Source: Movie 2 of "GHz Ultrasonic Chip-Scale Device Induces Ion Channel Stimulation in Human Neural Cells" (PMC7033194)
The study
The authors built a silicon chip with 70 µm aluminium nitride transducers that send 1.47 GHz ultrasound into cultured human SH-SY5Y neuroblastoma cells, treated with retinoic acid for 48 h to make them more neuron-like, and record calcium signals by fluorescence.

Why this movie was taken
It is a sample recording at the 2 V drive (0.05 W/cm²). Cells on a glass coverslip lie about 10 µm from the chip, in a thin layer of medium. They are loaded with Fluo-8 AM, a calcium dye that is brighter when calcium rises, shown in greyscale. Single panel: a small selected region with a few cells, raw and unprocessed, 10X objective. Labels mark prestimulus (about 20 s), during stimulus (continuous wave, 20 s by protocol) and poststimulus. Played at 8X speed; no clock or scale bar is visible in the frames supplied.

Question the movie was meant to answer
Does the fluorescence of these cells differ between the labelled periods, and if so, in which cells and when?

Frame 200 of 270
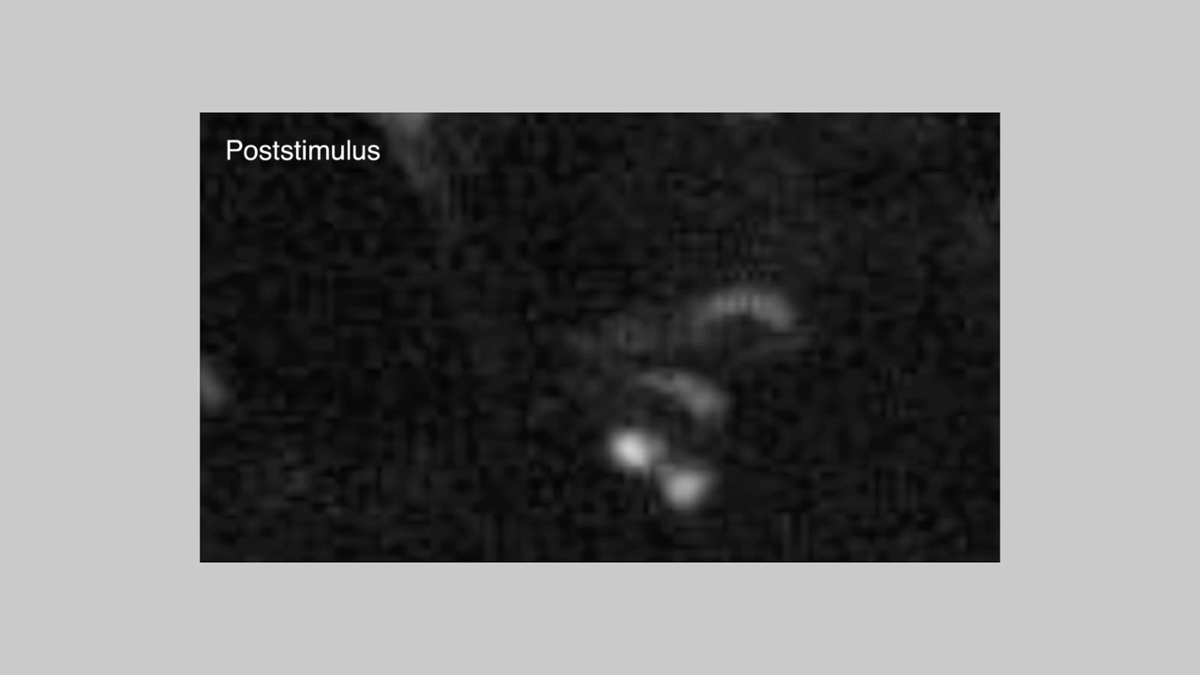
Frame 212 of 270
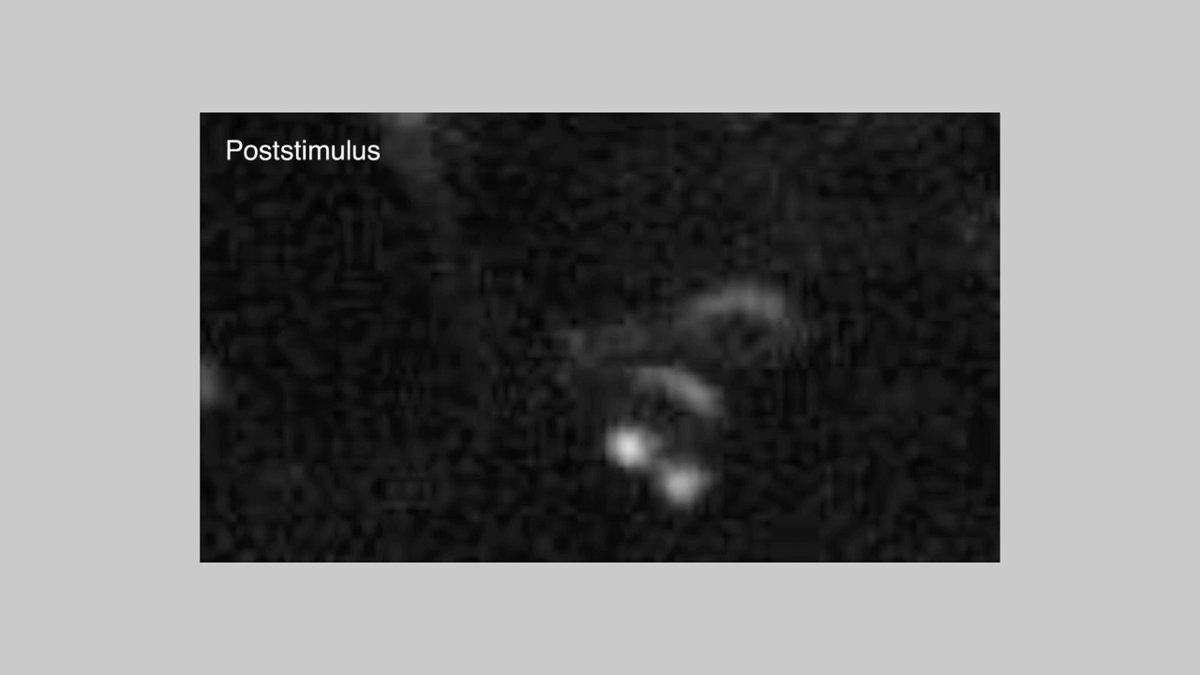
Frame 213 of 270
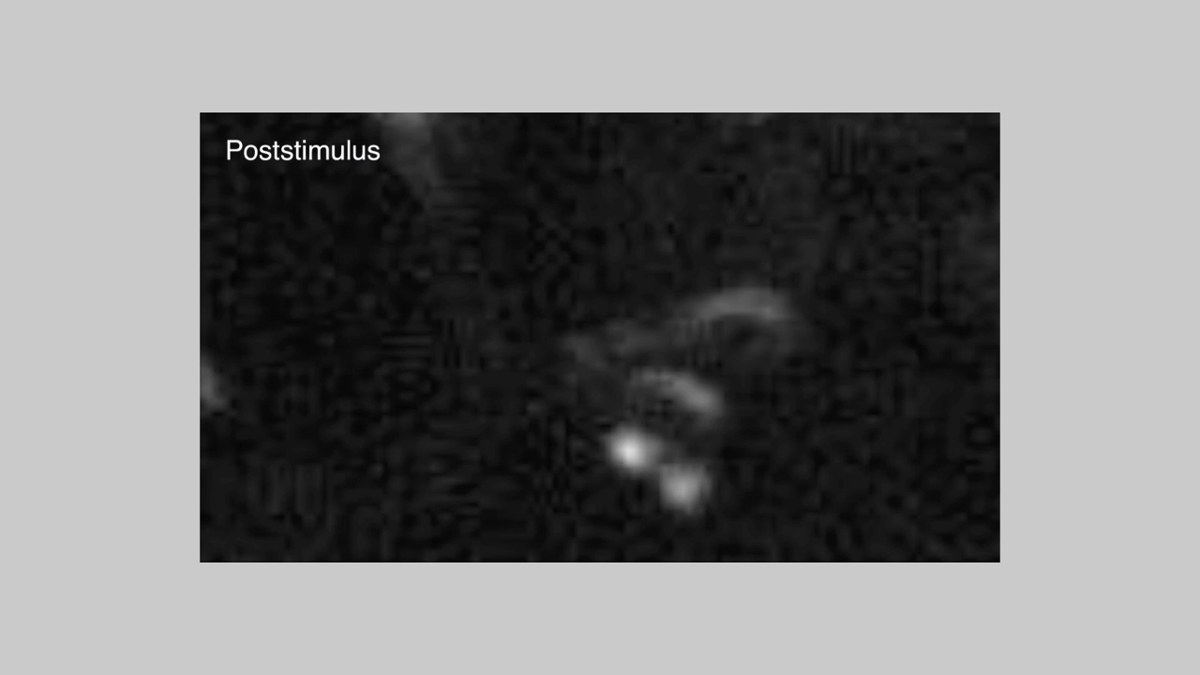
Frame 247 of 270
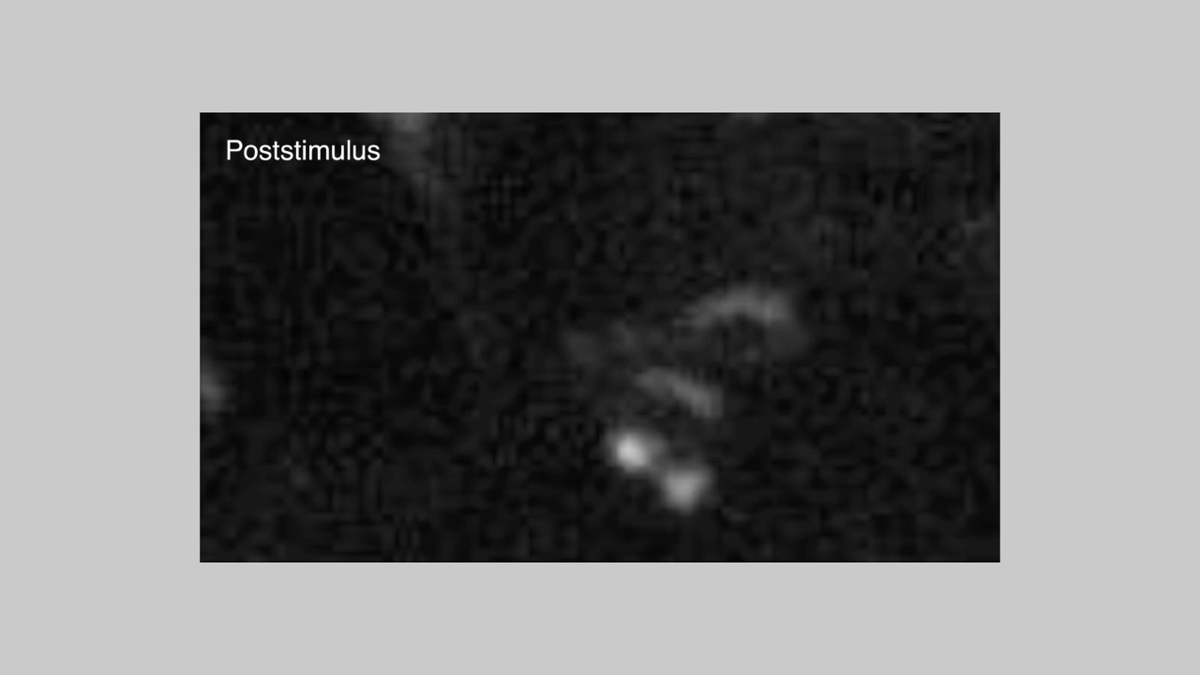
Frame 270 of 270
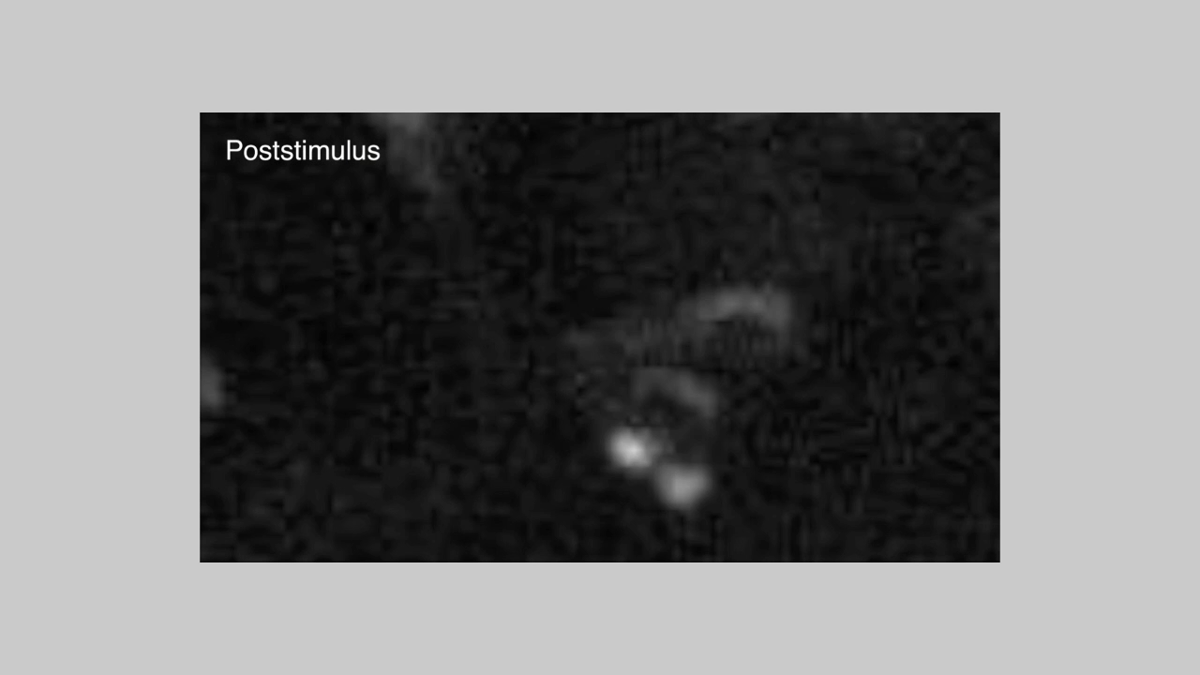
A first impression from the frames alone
One faint cell makes a slow, large Fluo-8 transient long after the stimulus label has gone. Seen in frames: the curved cell is barely visible through prestimulus, labelled stimulus and early poststimulus, then brightens from about frame 183, roughly doubles by about frame 216 and fades in place while its outline stays fixed. The pair and the arched cell do not rise. Established knowledge: direct gating of a membrane channel would normally raise calcium within a second or so, whereas IP3-linked release or a diffusible messenger can take many seconds. Inference: if ultrasound is the cause, a slow intermediate step is needed, such as phospholipase C, released ATP, store overload or slow heating. A spontaneous transient is the main alternative, and one event cannot decide. The responder is also among the dimmest cells at baseline.

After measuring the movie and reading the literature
A real late calcium rise, already plotted
One faint cell brightens more than twofold and then fades, well after the ultrasound label has gone; the event is real, but the source paper plots many such late calcium rises and discusses why they come after the stimulus.

The question was whether a faint curved cell in the 2 V ultrasound movie really makes a large calcium rise long after the stimulus label has gone, and whether this tells us how ultrasound acts. The deciding tests of cause, a drive-off sham and drug blocks on the same cell, are not in the data.

The rise is real, in 1 cell and 1 small patch of 9 structures traced. The cell stays at 20-23 grey levels until about frame 185, peaks at frame 217 at 2.3 times baseline, and is still falling at the end; noise is about 1.2 levels. In equal windows, 0 of 681 tiles rise strongly before the label and 9 do in frames 142-210. The bright pair dims with constant width, so a focus step, gain change or stray light does not explain it, although there is slow drift of 1.5-3.4 px. The outline matches a shape visible at baseline. The patch to its left follows about 8 frames later, which the first reader did not note.

The delay is less certain than it looks. In all four movies labels change on multiples of 24 frames, and the labelled stimulus lasts 24 frames in two and 48 in two, although protocol gives 20 s. If label onset is right and the stimulus lasted 20 s, the rise began about 10-17 s after its end; this assumes a frame rate.

Similar events appear in 2 of 3 other movies, at scattered times, and are absent with gentamicin (0 of 624 tiles). Against a clean link, two patches in the 5 V movie rise before the label. Regions were chosen by the authors and cannot give rates.

The paper already reports this. Figs 6, 9 and S3 plot 2 V transients well after stimulus end, and the text says transients arise after the stimulus, gives network, threshold and slow-transient reasons, and takes its statistics 40 s after the end. Movie 2 is supplied as an example.

The cause stays open. All three 2 V trials change significantly and the low-intensity and gentamicin trials do not, but single control cells also reach about 2.0-2.2, nearly this cell's 2.3. I put dependence on ultrasound at about 55%. A slow step is plausible: in PC-3 cells focused ultrasound releases stored calcium, with 20-30 s delays under some inhibitors, whereas cortical neurons respond within about 200 ms. Nothing here separates store release, a messenger or threshold build-up. The useful leftover is practical: do not measure latency from these labels.

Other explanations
1. Spontaneous transient, unrelated to ultrasound: about 38%. For: one event, scattered delays, a prestimulus period shorter than the poststimulus period, selected regions, no sham, pre-label rises in the 5 V movie (2 patches), single control cells reaching about 2.0-2.2. Against: no significant change in 3 of 3 low-intensity and 3 of 3 gentamicin trials; gentamicin movie 0 of 624 tiles. Gentamicin could also suppress spontaneous activity.
2. Late effect of illumination or dye load: about 5%. For: clear bleaching, onset late in a long exposure. Against: low-intensity and gentamicin recordings, imaged in a similar way, show no significant rise.
3. Focus, drift or thickness change: about 5%. For: slow drift of 1.5-3.4 px; the authors themselves flag a few late 0.05 W/cm2 traces, at about 41 and 77 s, as possible motion (Fig. S3b). Against: drift is steady, pair width is constant, and the signal rises and falls in place.
4. Scattered light or display scaling: under 2%. The pair dims throughout while the curved cell rises.
5. Passing debris: under 2%. Fixed outline matching the faint baseline image.
Rivals 3-5 contest that it is a calcium signal; rivals 1-2 contest the cause.

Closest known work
Nearest: PMC7033194 (opened), the source itself: same cells, dye, drive and late transients. Left as new: only the lag to the second patch in this movie and the point that the labels are a poor clock.
PMC7325310 (opened, selected passages): focused ultrasound on PC-3 cancer cells; responses lost with thapsigargin, kept in no or low external calcium; with pannexin-1 or IP3-receptor inhibition, onset shifts by about 20-30 s. Same: ultrasound followed by slow single transients. Differs: other cells, other ultrasound, delays that appear under drugs.
PMC8789820 (opened, selected passages): focused ultrasound on mouse cortical neurons; gradual calcium build-up, onset delay about 200 ms. Same: build-up idea. Differs: about a hundred times faster, which counts against simple build-up as the cause here.
PMC10673841 (opened, selected passages): pressing one neuron gives slow calcium plateaus (about 42 s) that pass to about a third of neighbours by gap junctions. Same: slow events, spread. Differs: pipette, not ultrasound.
Merino et al. (ref. 32) not opened; the source says 1 MHz ultrasound alone did not stimulate this line.

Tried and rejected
Slow ramp beginning at the stimulus label as a sign of priming: a two-slope fit breaks at frame 48 in one one-sided cell (label 49), but at 68 in the other, at 39 in the curved cell (label 73, weak fit, F 6), and at 47, 106 and 84 in 5 V structures (label 73). 1 of 6 fits, so dropped. Fixed delay after the label: rejected, 5 V peaks spread from frame 140 to 245. No activity before the stimulus: holds for the 2 V movie (0 of 681 tiles above 12) but not for the 5 V movie (6 of 456 tiles above 12). Smooth wave along the curved cell: only the left end lags, and the pixel map is noisy at the edges. The first main-movie pre-label tile count included label text and is replaced by a check. First script failed on a missing module.

